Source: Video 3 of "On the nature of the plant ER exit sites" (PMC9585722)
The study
The authors use high-resolution confocal microscopy (Zeiss LSM880 with Airyscan, 100x oil objective) in living plant cells to examine how the endoplasmic reticulum (ER), its exit sites and Golgi bodies are arranged relative to each other.

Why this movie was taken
Most of the imaging was done in tobacco leaf epidermal cells expressing the markers transiently. This movie films Arabidopsis thaliana (Col-0) stably expressing both markers, with no drug treatment indicated. Green is GFP-HDEL, which marks the ER lumen; magenta is ST-mRFP, which marks medial/trans-Golgi cisternae. Single panel, merged channels, 50 frames. Scale bar 0.5 µm. No clock is printed and the frame interval is not stated for this movie; the tissue is not named.

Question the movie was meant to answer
In stably transformed Arabidopsis, how are the ER and Golgi bodies arranged relative to each other, and how do their shapes and positions change over time?

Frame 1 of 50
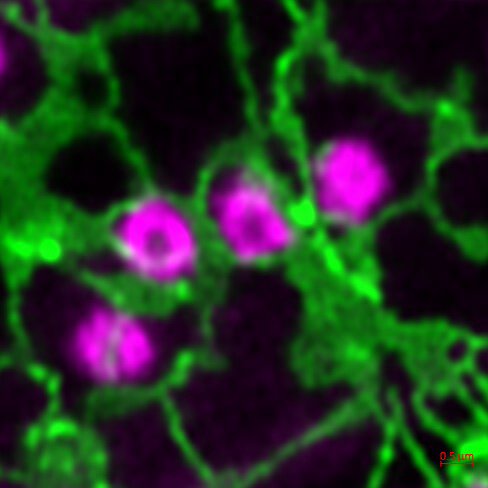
This is a small patch of the ER and Golgi in a living plant cell. The ER is a continuous membrane network of tubules and flattened cisternae, its lumen marked by GFP-HDEL, which HDEL-dependent retrieval keeps in the ER. Plant Golgi are separate stacks scattered through the cytoplasm, and ST-mRFP marks their medial/trans cisternae. In other work, ER exit sites pass cargo to the cis-Golgi through COPII, COPI returns escaped material, and stacks travel with the ER on actin and myosin, physically tethered to it. The movie asks how closely the two stay arranged as both remodel.

At the start, ER sheets are joined by tubules around open polygons of cytoplasm, a typical mixed network. Four Golgi bodies, each just over 1 µm across, sit against it. Two show a dimmer centre, which fits cisternae seen face-on with ST-mRFP concentrated toward the rim. The ER curves around the central stack as a partial cradle and borders the others, and a thin ER strand crosses the lowest one, passing over or under it. Bright GFP-HDEL spots, one wedged between two Golgi, are probably thicker pockets of lumen; without a COPII marker they cannot be called exit sites. A single frame shows proximity but not attachment, which shared movement would support.

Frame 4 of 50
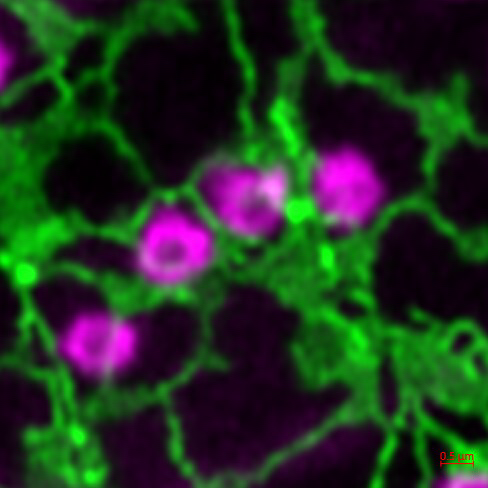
The ER is remodelling around Golgi bodies that shift by only about 0.3 µm while staying beside it. The left and central stacks move in different directions, yet the ER between them keeps fitting their outlines: the cradle narrows into a thin tubule between the two, and an arch forms over the left stack with a small gap. This fits local tethering with flexible ER, but ER simply filling crowded cytoplasm could look similar. The lowest stack slides about 0.2 µm sideways while the strand crossing it stays put yet still lies across it, so the strand does not hold it rigidly; a loose tether remains possible.

Beside a fifth stack, cut off by the edge of the field, ER sheet opens into tubules and polygons, and small gaps appear in the sheet below the central pair. In other work, reticulons, ROOT HAIR DEFECTIVE 3 and actomyosin shape such conversions. One bright GFP-HDEL spot travels about 0.5 µm, away from the left stack, and stops where ER tubules meet, so it is not fixed to that stack. In Arabidopsis, exit sites not bound to a Golgi also move along tubules and sheet rims (PMC7322076), so its mobility does not show what it is. The spot between the central and right stacks shifts and re-forms, and cannot be tracked confidently.

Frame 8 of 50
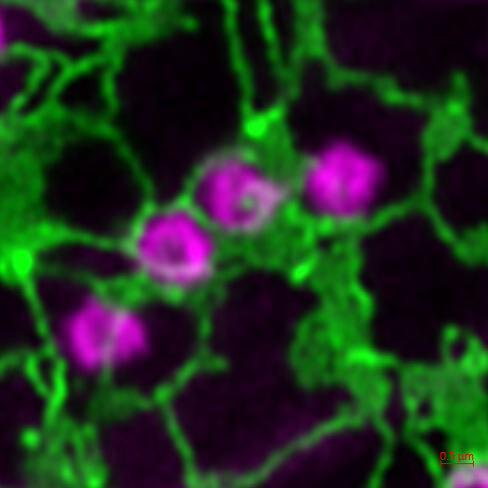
The ER network keeps turning over while the Golgi stacks hold nearly still, each ending within about 0.2 µm of where it was, so the association outlasts any particular ER shape. Above the central and right stacks, a second tubule appears beside one that was already there, and the two converge on a widening sheet. Around the left stack the arch closes in, and beneath the right stack a gap opens and partly fills while a thin ER rim stays against its lower edge. A rim kept while neighbouring ER rearranges fits local adhesion better than passive packing, though it does not prove a tether.

GFP-HDEL also curls over one side of the central stack and into its dim centre. ER passing just above or below is likelier than HDEL cargo inside the cisternae.

The bright pocket wedged between these stacks is gone within one frame. Others appear along the strand above, and one settles where the tubules meet the sheet. This could be lumen shifting along the ER, but exit sites in Arabidopsis also wander over tubules and sheet rims (PMC7322076), so movement alone does not rule them out.

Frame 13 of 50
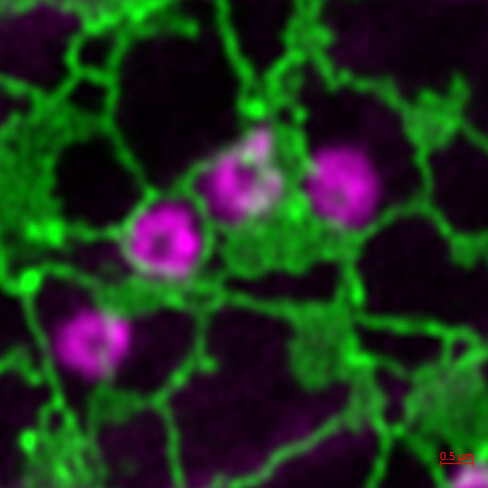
The ER is rebuilding its connections faster than the Golgi stacks move, while its contact with them persists. The sheet bridge below the right stack opens into gaps and thins to tubules, leaving a compact sheet under the central pair. A tubule now runs from the bridge to the sheet at far right, and by the latest frame another joins the ER beneath the left stack to the detached lower sheet. That link appears within one frame, so tubule growth and fusion, or a tubule entering focus, could explain it.

The left stack is now ringed almost completely by ER, and keeps it while drifting about 0.2 µm. The lowest stack also shifts by nearly 0.2 µm and its strand ends nearer its edge, but the strand never leaves it, which still allows a loose tether.

The central stack's ST-mRFP changes most: a short arm on its ER-covered side lengthens toward the tubule junction. In the last frame step its leading edge jumps about 0.5 µm, roughly half of it by a shift of the whole stack. This is probably a cisternal margin being stretched or tilted, perhaps by ER adhesion or actomyosin; the merged signal does not show cargo transfer.

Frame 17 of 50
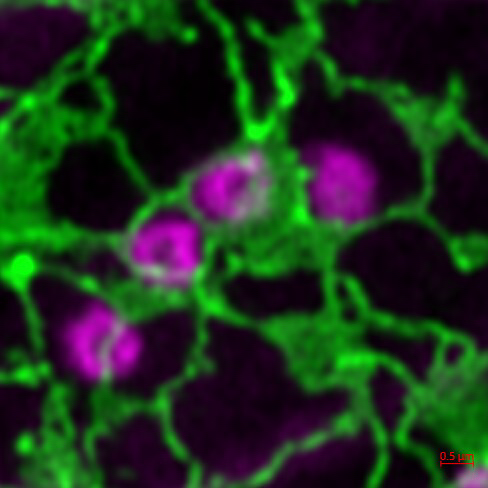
The central Golgi stack takes back the arm it had extended: ST-mRFP shortens into its corner over the first two frames and the body ends compact. A bright GFP-HDEL bead sits at the base of that corner as it shortens, brightest midway, so ER lies right over or under the deforming margin. Such quick recovery fits an elastic cisternal margin that was briefly pulled or tilted, not a fragment budding off. The ER tubule junction above follows later, dropping about 0.35 µm toward the stack. The delay could mean a physical link, but the junction had already swung this far before, and separate actomyosin forces could produce the same order.

The left stack briefly points a corner toward the spot where a tubule meets its ER ring, then flattens. The ring stays close below but stands away from the stack's upper side, so contact is probably local, not all around. The right stack is touched by a small ER projection on the side facing the sheet, another local contact.

The lowest stack drifts back so that its strand crosses nearer the middle, with ST-mRFP dimmer along that line. It wanders without leaving the strand, so a loose tether remains possible.

The new link to the lower sheet persists as the sheet spreads along it, supporting a real connection.

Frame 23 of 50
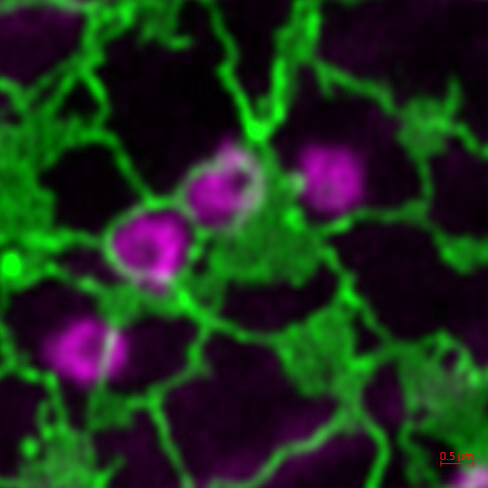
The central Golgi stack deforms again at the same ER-covered corner, though less than before. An ST-mRFP point rises about 0.2 µm toward the tubule junction about midway through the interval, then GFP-HDEL runs along its side, leaving a dim notch between tip and body. The junction barely moves this time, so the cisternal margin changes shape beneath a nearly fixed piece of ER. This recurrence favours a persistent local contact or pull, though tilting could look similar.

All four stacks drift the same way, by 0.1 to 0.25 µm, while nearby ER junctions shift less than 0.1 µm, so this is movement through the network, not of the whole field. The ER refits closely around the left one, including the side where there was a gap, so that gap was temporary. The lowest stack's strand straightens and ends nearer its edge, again consistent with, at most, a loose tether.

Between the central and right stacks, the ER evens out into a broad sheet, while the paired tubules below become one, probably by fusion or sliding together. The rim under the right stack separates slightly, but a small ER projection touches its side where one did before, suggesting a recurrent contact in the same place.

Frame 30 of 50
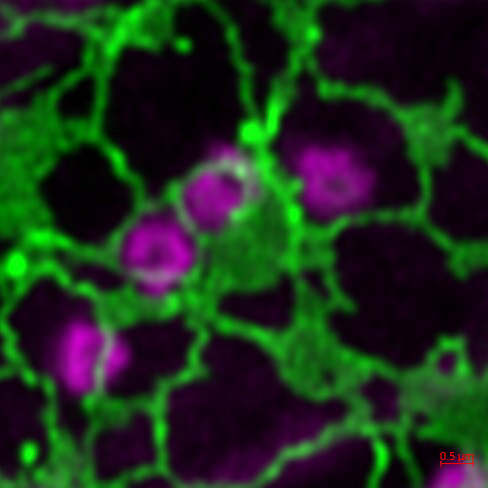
The ER beside the central and right Golgi stacks switches tubule partners while its contacts with both stacks persist. Above the junction, the left tubule's attachment slides up its neighbour until the tubule is lost from view. A short process then rises from the junction, lengthens to about 1 µm with its far end free, and by the next frame spans the open cytoplasm again, from a junction swollen with GFP-HDEL. This looks like a tubule withdrawn by sliding and replaced by growth from the junction, though an old tubule dropping back into focus is possible. Below, the tubule that led from the sheet toward the far-right ER loses its distal link and is left with a free tip, while another joins the sheets. Such sliding, release, growth and reconnection fits actomyosin pulling and membrane fusion.

GFP-HDEL concentrates along the sheet's margin facing the right stack, probably as a tubule or thickened edge holding more lumen. From it, a small projection again meets that stack on the same side, a lasting local contact.

The central stack's ST-mRFP corner lengthens toward the junction by only about 0.15 µm and shortens again, too little to tell from its frame-to-frame variation. The lowest stack stays beneath its strand, again compatible with a loose tether.

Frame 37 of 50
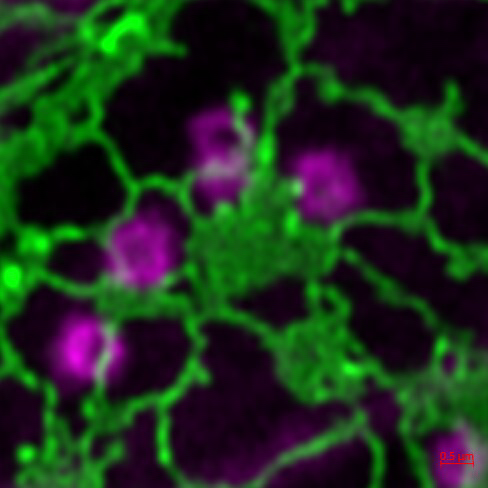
The central Golgi stack and one ER tubule now move together, the strongest sign of attachment so far. The GFP-HDEL swelling leaves the junction and becomes the bulbous tip of a short tubule over the stack's leading margin. Both advance by about 0.9 µm to their furthest point, then fall back by about half and a third respectively, with tip and margin staying within 0.2 µm of each other throughout. The stack stretches, then opens into a rimmed lobe with a dim centre beyond the ER strand crossing it. That strand hardly moves, so the stack slides past it. Matched advance and partial recoil suggest that this tubule, at its tip or along its side, holds the cisternal margin while actomyosin pulls one or both. They start together, so the order does not show which leads. This bright pocket, unlike earlier ones, stays with a stack, but it still cannot be called an exit site.

The ER sheet spreads toward the space the stack vacates. The left stack drifts about 0.3 µm away, leaving the ER arch above it so that its ring opens out. Elsewhere a long tubule reaches across the open cytoplasm to the ER at far right, and the upper tubule disappears, probably by merging with its neighbour.

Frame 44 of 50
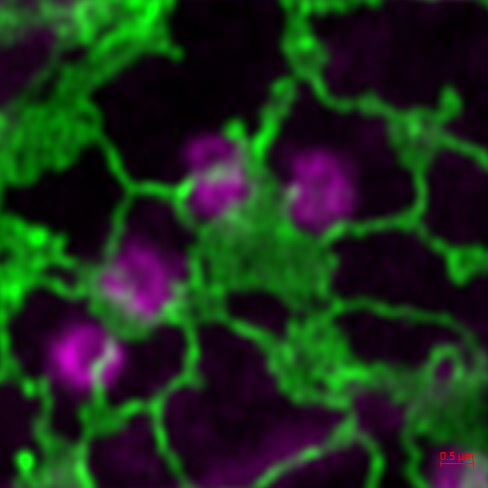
The central Golgi stack gives back most of its advance, and the ER tip comes back with it. Both hold through the first frames, then retreat about 0.4 µm together, and the ST-mRFP lobe loses its dim centre. The ER strand crossing the stack barely shifts, so the general ER is not simply carrying both. This paired return strengthens the case for attachment at the cisternal margin, with recoil probably following reduced actomyosin pull.

The left stack moves about 0.45 µm toward the lowest one. The three-way ER junction above it stays put while their connecting tubule lengthens, and the ER cradle beneath extends with the stack. Tethering could explain this, though the stack could also be pushing the ER. The right stack keeps its small ER contact.

Elsewhere, the long tubule's attachment slides down the sheet margin to the lower bridge, keeping its distal link. At upper left, strands merge into a broader, perforated sheet, showing that ER conversion also proceeds away from these stacks.

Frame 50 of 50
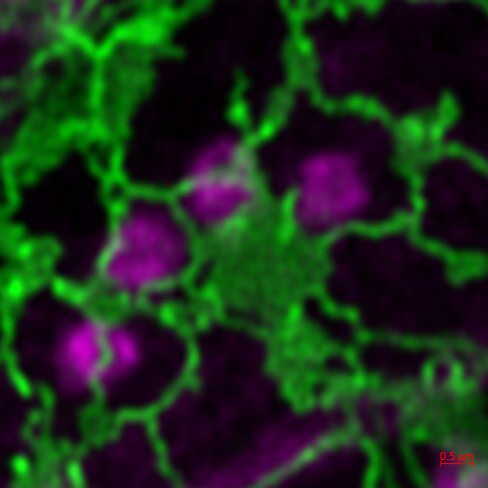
The left Golgi stack springs back about 0.45 µm toward the three-way ER junction, half of it in one frame step, recovering its earlier displacement. The ER reshapes around it: tubules now follow its sides and lower edge, while sheet remains between it and the lowest stack. This fits release of actomyosin pull against a flexible tether, though independent transport could look the same.

The central stack's ER-tip pairing loosens. Within one frame the tubule sends a thin process about 1.1 µm beyond the stack, which stays behind and compact. The process stays about 1 µm long while its bright swelling moves outward by about 0.4 µm, so the bulbous tip does not grip the stack now; if attachment persists, it lies nearer the tubule's base or the crossing strand. The lowest stack drifts beneath its strand again without leaving it. The right stack keeps its small ER contact.

Upstream of the junction by the left stack, one tubule becomes two, converging on a tiny ER ring by the end, while a GFP-HDEL-rich ridge crosses the adjoining sheet. Over the movie, Golgi–ER association outlasts individual ER shapes, favouring flexible, local and probably changeable attachment.

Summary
The ER is a continuous, constantly rebuilt network, and Golgi stacks sit against it as separate bodies. In other work, COPII and COPI carriers exchange cargo between them, while actomyosin moves both; neither the carriers nor actomyosin is labelled here. No clock or interval is given, so times are frame numbers.

Four whole stacks rest beside ER sheets and tubules at frame 1. Through frame 23 they mostly drift a few tenths of a micrometre while the ER converts sheet to tubules, opens gaps, makes links and refits around them. The central stack extends and withdraws a corner at its ER-covered side, strongly at frame 13 and less at frames 20–21. Its leading edge then advances about 0.9 µm alongside an ER tubule tip by frame 35, and by frame 44 both have retreated. The left stack moves away and springs back between frames 37 and 50. At the end, the ER tip extends about 1 µm beyond the central stack without it. Every stack still borders ER, though few of the original ER shapes remain. Actomyosin pulling against flexible attachments probably explains these movements. ST-mRFP fades in all four stacks, most likely by bleaching.

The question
The movie answers this partly. It clearly shows each Golgi stack staying beside the ER as both move, with the ER cradling, ringing or crossing it (frames 1, 8, 23, 37, 50). ER shape changes faster than stack position: a broad sheet replaces separate pieces between the central and right stacks by frame 23, and the left stack's ring opens by frame 37. The ER tip and the central stack's margin advance and retreat step by step together (frames 30–47, correlation of steps 0.91), while the other stacks do not follow. This supports attachment, but the tip's later independence (frames 48–50) argues against a fixed grip there. In other work, pulling a Golgi with a laser trap made the ER follow in 41 of 45 cases in plants with the same two markers (PMC5853478). Crowding could also keep them together here. One optical plane, unknown timing and no exit-site, actin or tether marker leave contact, speed and mechanism unresolved.

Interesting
1. An ER strand crosses the lowest stack throughout, even as the stack drifts, and one crosses a stack in the companion Arabidopsis movie too. ST-mRFP often dips at the strand, but not in every frame, and part of the dip may be the stack's own dim centre. The ER may lie in a groove or between two cisternal lobes. The strand's persistence is certain; the geometry is not. Z-stacks and correlative electron tomography would test it.

2. The central stack deforms repeatedly on the same side, with a 0.5 µm jump of its edge at frame 13, about 0.2 µm at frame 20, and then the long advance. This could reflect elastic cisternae pulled at a lasting ER contact. I am moderately confident of deformation, though tilting could mimic it. Fast volumetric imaging, latrunculin B, myosin mutants and optical tweezers would separate these explanations.

3. GFP-HDEL-rich pockets differ in behaviour: some form and vanish within a frame, one swelling goes from a junction to a tubule tip (frames 30–37), and one near the field edge stays bright from first frame to last. They could be pockets of wider lumen or locally concentrated cargo. Their movement does not rule out exit sites, since free exit sites of similar size travel along tubules and sheet rims in Arabidopsis (PMC7322076). An ER membrane marker would test for swelling, and a SEC24 or SEC16 marker would test for exit sites.

